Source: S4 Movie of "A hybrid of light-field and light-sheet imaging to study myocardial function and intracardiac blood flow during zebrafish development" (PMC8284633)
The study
The authors combine light-sheet microscopy (heart muscle) and light-field microscopy (moving blood cells) in live, anaesthetised, agarose-mounted zebrafish embryos, aligning the recordings by cardiac phase afterwards to follow heart wall motion and blood flow together in 3-D.

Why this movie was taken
To compare three example fish at 3 days post fertilization, Tg(cmlc2:GFP; gata1a:dsRed), with no treatment under test. Columns are fish 1, 2 and 3. Top row: myocardium (cmlc2:GFP, green), x-y view. Middle and bottom rows: blood cells (gata1a:dsRed), x-y and x-z views; the caption calls them red, but the frames use a blue-purple to yellow-white intensity scale. Chambers are not labelled. A circle beside each heart goes from empty to filled, probably a progress indicator (unsure). A red arrow added by the authors points to an event of interest. Data were acquired at 200 volumes per second; playback timing is not stated. Scale bar 50 µm.

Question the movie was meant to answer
How do the heart wall and the blood cells inside it move during the heartbeat, and how alike are different fish?

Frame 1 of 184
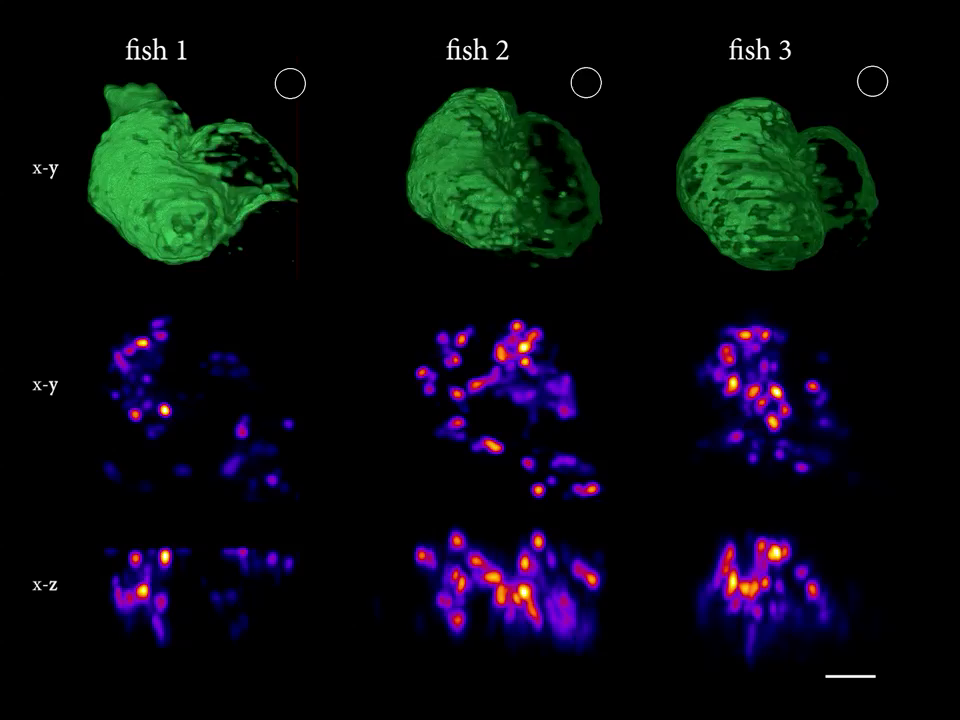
These are embryonic two-chambered hearts pumping red blood cells. cmlc2:GFP marks heart muscle, and gata1a:dsRed marks the erythrocytes. In each fish the thick, nearly continuous wall is the ventricle and the thinner, gappy wall beside it the atrium; the authors label the chambers this way in a companion movie of what looks like the same heart as fish 1. They meet at a constriction, presumably the atrioventricular canal, and the muscular collar atop fish 1's ventricle is probably its outflow end.

In the known cycle, the atrium contracts first and fills the relaxed ventricle. Conduction slows at the canal, then the ventricle contracts and ejects blood, with the canal's developing valve limiting backflow. Hearts at this age typically beat two to three times a second. The companion movie's clock gives 920 ms for two beats, which fits one 5 ms volume per frame here, so each beat is sampled densely enough to ask how wall motion drives cell motion, and whether fish agree.

The ventricles of fish 1 and fish 3 look broad and rounded and hold most of the brighter cells, suggesting they are relaxed and well filled. Fish 2 looks earlier in its cycle: its ventricle is shorter, and more than half of its erythrocyte signal lies in a large atrium, much of it crowded beside the canal. One frame cannot give direction of motion. Depth streaking in x-z probably exaggerates cell length.

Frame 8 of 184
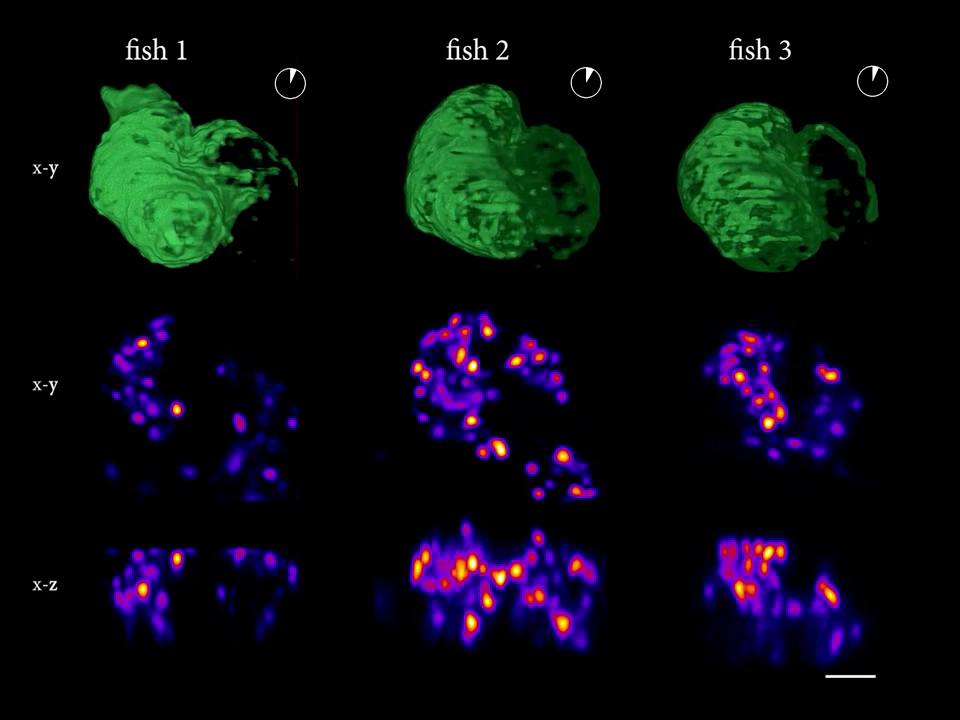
Fish 2 is filling its ventricle. Erythrocytes clustered near the presumed atrioventricular canal stream into the ventricular region, which starts sparsely occupied and ends crowded, and the atrium's share of the blood signal falls from about 60% to under 30%. The atrial wall draws in and its muscle gaps narrow as the ventricle bulges, so atrial contraction is probably driving this inflow. Erythrocytes below the atrium hardly move and are probably waiting in the venous inlet. By the end a brief cell-poor gap separates the ventricular cells from a cluster still in the atrium, so emptying is not complete.

Fish 3 behaves differently: erythrocytes appear along its thin atrial wall while those in the ventricle shift little and the ventricle shrinks slightly. Its atrium is probably refilling from the veins near the start of ventricular contraction. In fish 1, faint cells likewise spread through the atrium and most ventricular cells barely move. One faint cell beside its canal shifts toward the atrium and fades, and another then brightens just inside the atrium; this may be a brief backflow as contraction begins, but the cell is too dim to follow continuously.

The hearts are therefore at different phases, with fish 2 about to complete filling while the others begin to empty.

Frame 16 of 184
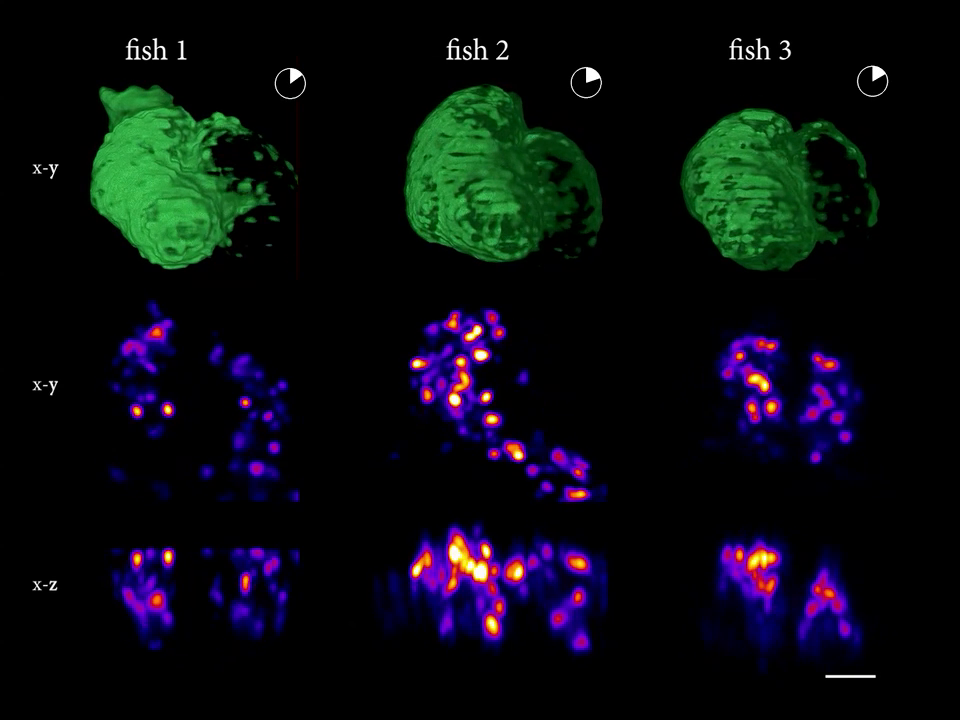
Fish 2 finishes emptying its atrium into the ventricle. The remaining atrial cluster beside the ventricle streams across within a few frames, its erythrocytes smearing lengthwise as they speed up, and then only a straggler remains, leaving under a twentieth of the blood signal in the atrium. The ventricle bulges to its largest size, about a fifth more projected muscle area than at the start, as the atrial wall withdraws, which fits a late atrial contraction completing the fill. Erythrocytes at the far lower end barely join in, which supports their sitting in the venous inlet rather than the atrium.

Fish 3 is ejecting. Its ventricle narrows and loses erythrocytes, especially from the end away from the presumed outflow, while the atrium gains cells. A clear gap develops between the two groups with no visible return flow, consistent with a closed canal, though the valve is unseen. Fish 1 appears to be doing the same: its ventricular cells shift toward the outflow collar, one reaching it, while cells spread through its refilling atrium.

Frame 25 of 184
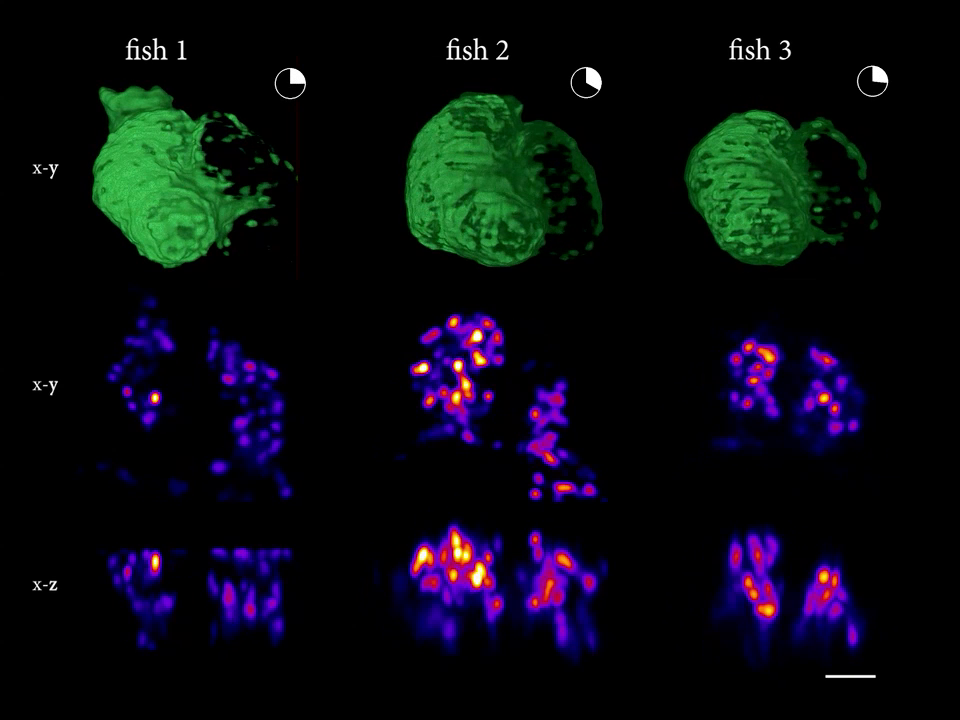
All three fish now appear to be in ventricular systole with atrial refilling, so fish 2 has reached the phase the others entered earlier. Its ventricular outline lowers slightly while the atrium swells and its muscle gaps widen. Erythrocytes below the atrium speed up, smear lengthwise and climb into it, leaving a cell-poor gap beside the ventricle. A relaxing atrium, perhaps also stretched as the ventricle contracts, would draw blood in like this, which supports the lower cells having waited in the venous inlet. A few erythrocytes near the ventricle's lower edge also move toward the atrium. Several had sat below the ventricle while blood was crossing the canal above them, so they are more likely inlet cells passing beneath it than backflow, although projection does not exclude a brief leak before the canal closes.

Fish 1 and fish 3 continue ejecting: their ventricles narrow further, remaining cells shift toward the presumed outflow, and their atria enlarge. In fish 1 the bright cells near the collar disappear, probably expelled. Neither shows return flow across the canal.

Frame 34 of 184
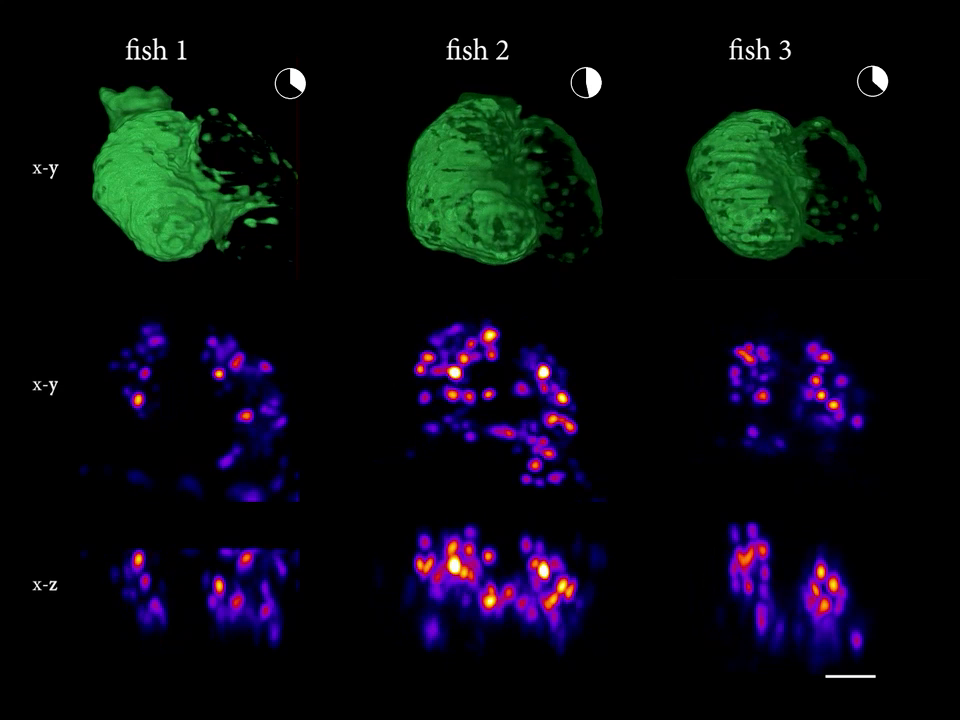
All three hearts remain in ventricular systole with atrial refilling, and in fish 2 a file of erythrocytes now runs along the ventricle's lower edge into the atrium. It is most likely a second venous path. Its faint tail reaches out past the ventricle's far wall, its cells advance at roughly 1 mm/s, and it enters the atrium about 40 µm below the line along which blood crossed the canal during filling, while the strip between the chambers at that line stays empty. In x-z the file lies deeper than most ventricular cells. Zebrafish embryos are known to return blood through a pair of common cardinal veins approaching from opposite sides, which would suit one file beneath the ventricle and one inlet below the atrium. Backflow through an immature canal is known at this age (PMC6831700) and cannot be excluded in projection, but it fits this route less well. Meanwhile, atrial cells climb and spread along the outer wall, so the chamber is still filling, and the remaining ventricular cells shift toward the presumed outflow.

Fish 1 and fish 3 narrow slightly further, suggesting late ejection. Fish 1's outflow collar is now nearly cell-free. In fish 3 a few erythrocytes appear near the ventricle's lower end.

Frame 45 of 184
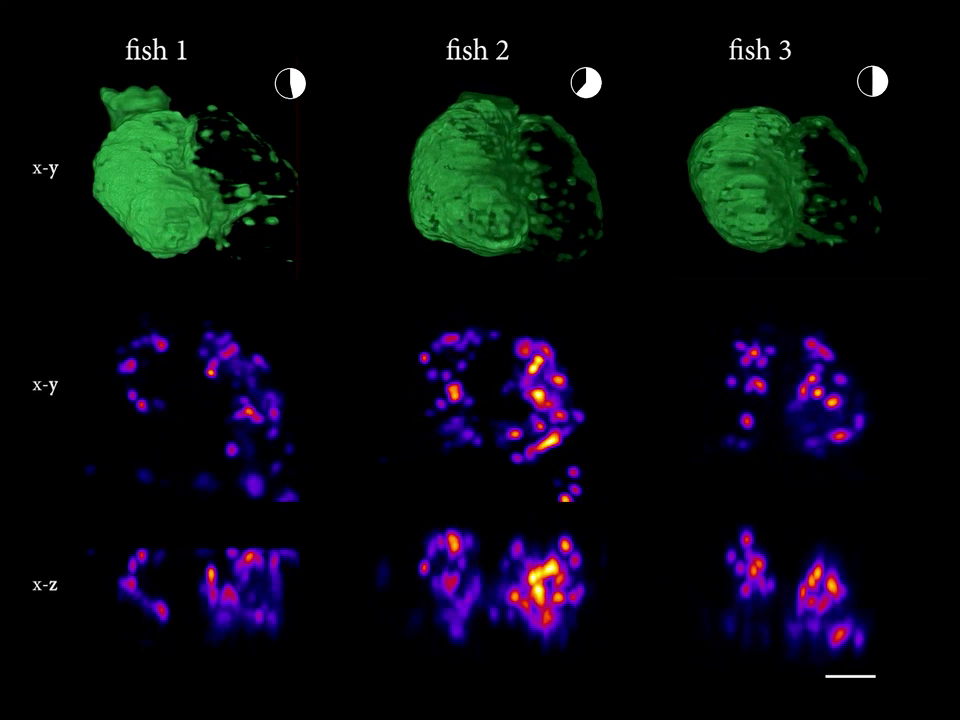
Fish 2 is late in ejection while its atrium nears full, rising from about a third to nearly two thirds of the heart's blood signal. The file beneath the ventricle thins as its leading cells climb into a dense column in the atrium. A cell-poor gap partly reopens behind them, though dimmer cells keep following along the same line from beneath the ventricle. Fresh erythrocytes also enter below the atrium from the opposite side. The atrium is therefore probably being filled from two directions, by two venous inlets meeting at its lower end. The canal strip between the chambers stays empty, so regurgitation is not needed to explain the file, although the valve leaflets are unseen. The ventricle shortens slightly and loses most cells at its outflow end, leaving a sparse ring.

In fish 1, faint cells stretch briefly into the outflow collar and vanish, so ejection was not over when the collar looked empty. A few cells remain around the contracted chamber. Fish 3's ventricle reaches its smallest size, while its atrium gains a deeper group low in the chamber. Neither ventricle is refilling from its atrium yet.

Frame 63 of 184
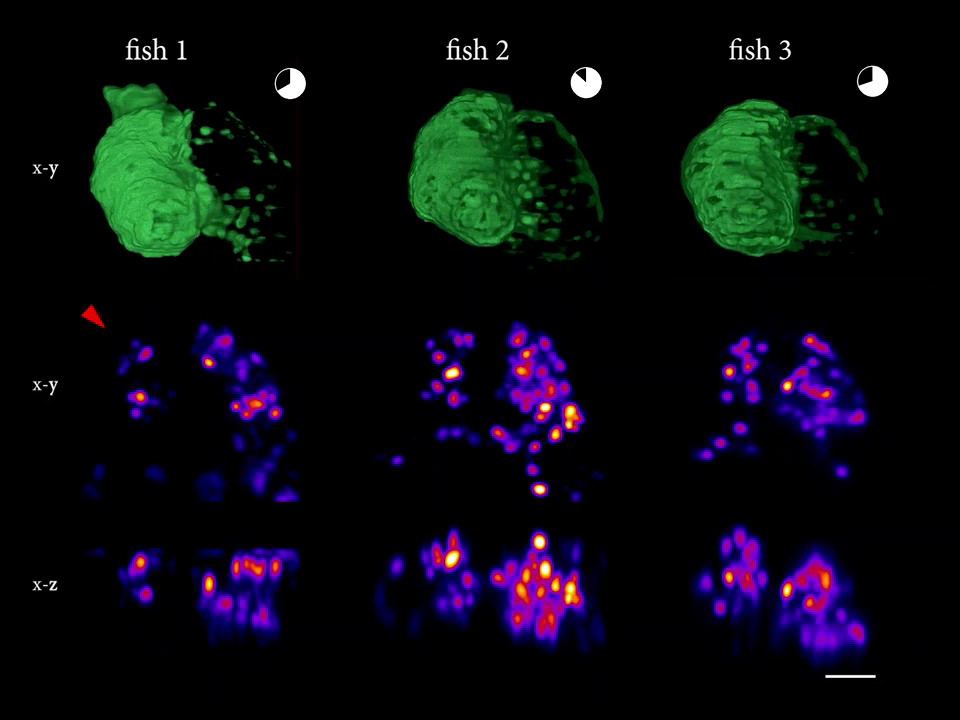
Fish 1's outflow end leaks back briefly, at the authors' arrow. A faint erythrocyte climbs to the mouth of the collar, halts, then reverses and returns toward the ventricle, covering about 22 µm in 25 ms and brightening as it comes, while other cells move inward along the outer wall. The ventricle is at its smallest, so falling ventricular pressure as ejection ends probably draws blood back before the outflow closes. At 3 days the outflow valve is known to consist only of cushions, and flow there is normally bidirectional (PMC6779468).

Fish 3 has moved from ejection into early relaxation: its ventricle widens and lengthens, regaining roughly a seventh of the area it lost, while its atrium stays large and keeps almost all its blood. Elastic recoil probably starts the expansion before any visible atrial squeeze, but brings in little. Erythrocytes gather low in the atrium and one reaches the canal.

Fish 2 is still at end-systole. Its ventricle's lower end draws in to its smallest size so far, and erythrocytes keep rising from the inlet into a crowded atrium. The file beneath the ventricle forms again, trailed by a cell beyond the ventricular wall, and fish 3 shows a similar slow file, which further favors a venous path.

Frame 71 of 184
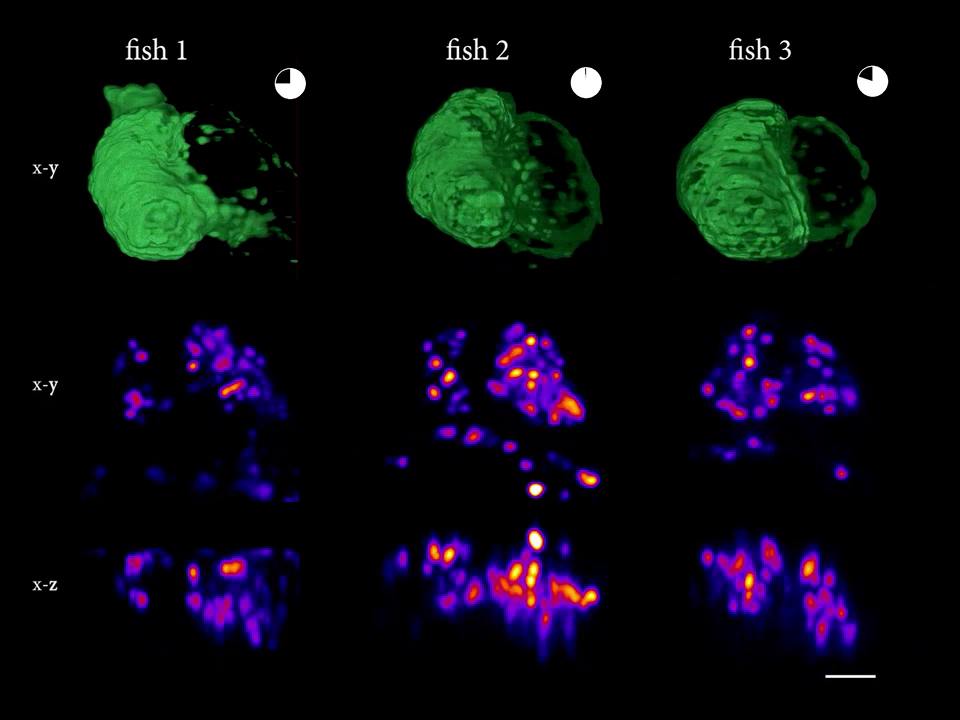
Fish 3 is filling its ventricle. Erythrocytes low in the atrium stretch across the canal into a brief bridge, then round the ventricle's lower end, leaving a sparser atrium behind. The ventricle widens while the atrial muscle closes into a nearly continuous, slightly drawn-in wall. Early atrial contraction has thus probably joined the slower, relaxation-driven expansion, and the two chambers exchange far more blood within these few frames than in the preceding twenty.

The atria of fish 1 and fish 2 seem to be starting the same contraction: their muscle gaps narrow and erythrocytes shift toward the canal, but few or none visibly cross. Fish 2's inlet cells pull up into a compact atrial cluster, and its ventricle's lower end broadens a little, so relaxation has probably begun.

The files beneath the ventricles in fish 2 and fish 3 creep toward the venous inlet, even as the nearby atrial cells move the other way. That further supports a separate venous path over regurgitation. In fish 1, the arrow disappears and the cells that came back from the outflow end settle along the wall, so that leak was brief.

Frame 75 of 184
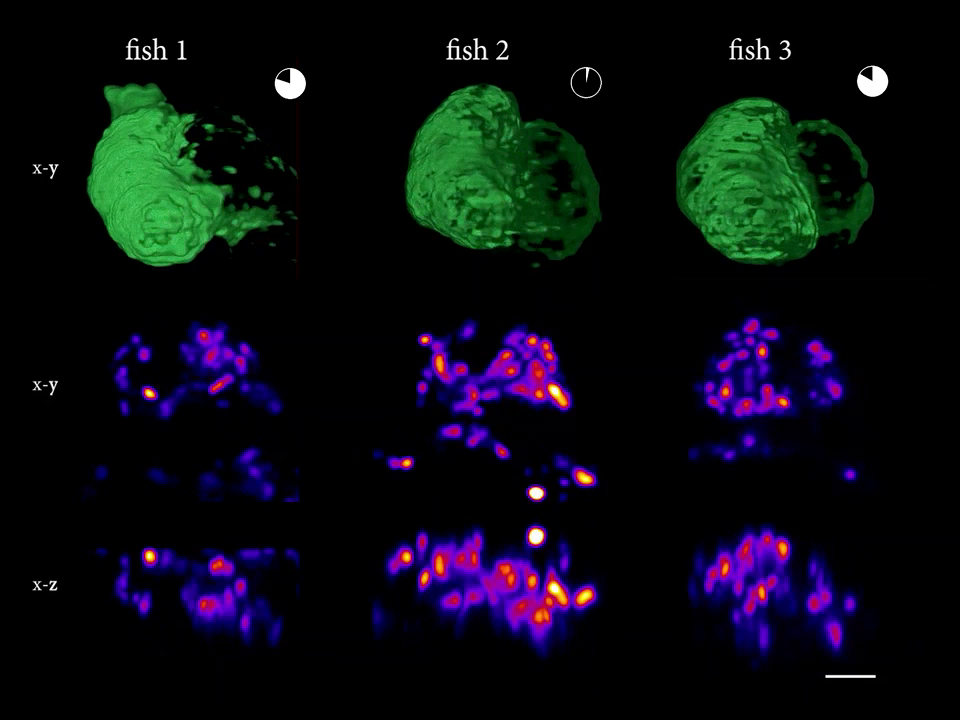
All three ventricles are now filling. Fish 2 crosses from preparation to inflow: its packed atrial erythrocytes stretch across the canal, the gap beside the ventricle closes, and the x-z populations join while the ventricle broadens at its lower end. The atrial muscle draws closer together and cells along its outer wall shift toward the canal, so atrial contraction is probably adding to ventricular relaxation. Fish 1 appears just behind, its ventricle enlarging as faint cells begin to span the chambers. Fish 3 is further along: its atrium is smaller and sparse, and erythrocytes crowd the ventricle's expanding lower end.

The file beneath fish 2's ventricle stalls while cells pour through the canal, again favouring a separate venous path, with flow perhaps checked by atrial contraction.

Fish 2's circle resets without a jump in the blood cells, so it probably marks cardiac phase. If each frame is one volume, a beat lasts roughly 0.35 s.

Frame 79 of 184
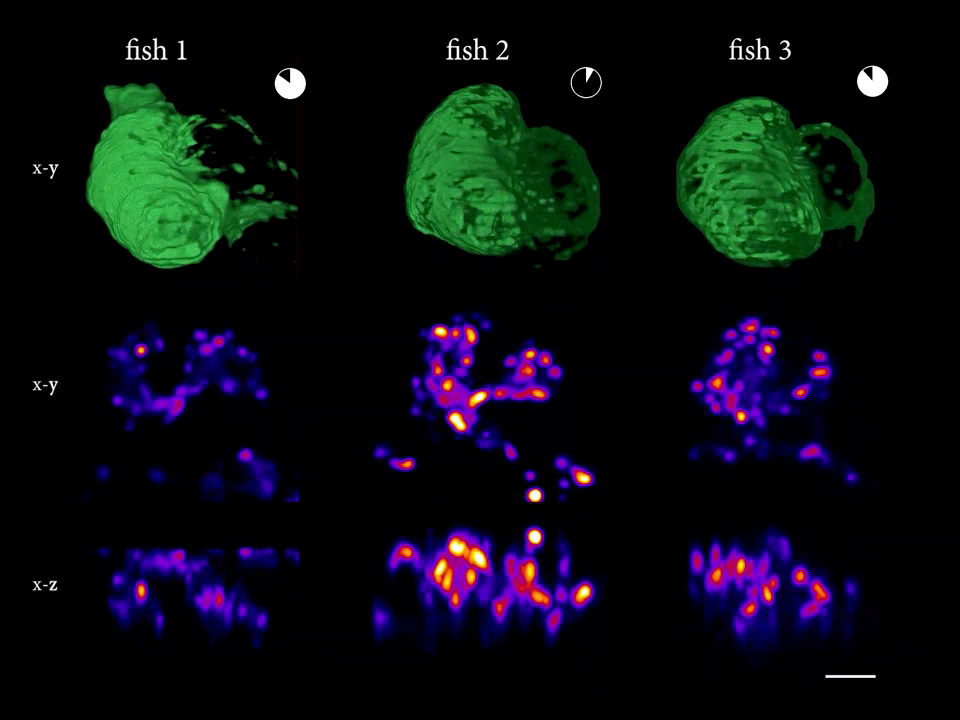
Fish 2 is in rapid ventricular filling, driven probably by atrial contraction on top of the ventricle's relaxation. Erythrocytes that packed the atrium squeeze into a narrow stream through the canal, then spread along the ventricle's walls. One group heads toward the lower end and others collect near the outflow end, leaving a relatively cell-poor center. The atrium thins out as its muscle closes around fewer gaps, and x-z shows the cell mass shifting to the ventricular side. The narrow stream suggests the canal, not the whole chamber boundary, sets the flow path. The inlet's brightest cells hardly move, so they contribute little to this pulse.

Fish 1 follows with fewer cells: those bridging the chambers move into its lengthening, broadening lower ventricle. Fish 3 is near the end of filling, its broad ventricle taking few new cells while the remaining atrial cells edge toward the canal. A faint streak also drops from the lower end of fish 3's atrium to the file beneath it in a single frame, and extra erythrocytes then lie there. The contracting atrium is therefore probably pushing some blood back into its veins as well as forward, which would be expected if the inlet has no competent valve yet.

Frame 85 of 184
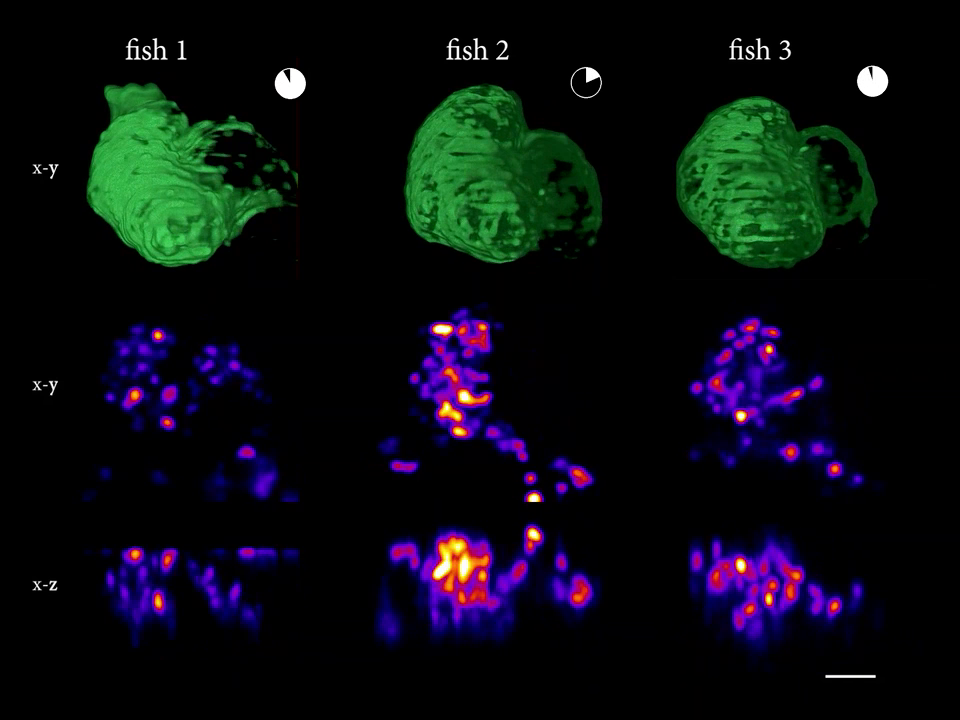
Fish 2 completes ventricular filling as its contracting atrium expels almost all of its erythrocytes. The cells form a narrow stream, one trailing straggler crosses the canal, and the atrium is left nearly cell-free beside a crowded ventricle. Ventricular cells keep rearranging at the lower end but hold position near the outflow, so ejection has not visibly begun. The same emptying occurred about 70 frames earlier, supporting my beat estimate and showing that the pattern repeats.

In fish 1, the cells spanning the chambers enter the ventricle and spread along it as the atrial muscle draws closer together, though some atrial cells remain. Fish 3 still passes cells through its canal as a late streak.

Cells beneath fish 3's atrium now move away from the inlet, covering about 20 µm in 25 ms and reversing the earlier creep. A second faint streak drops from the atrium toward them and another cell appears, so the atrial contraction is probably refluxing blood into the veins. The file in fish 2 fills in without a comparable reversal.

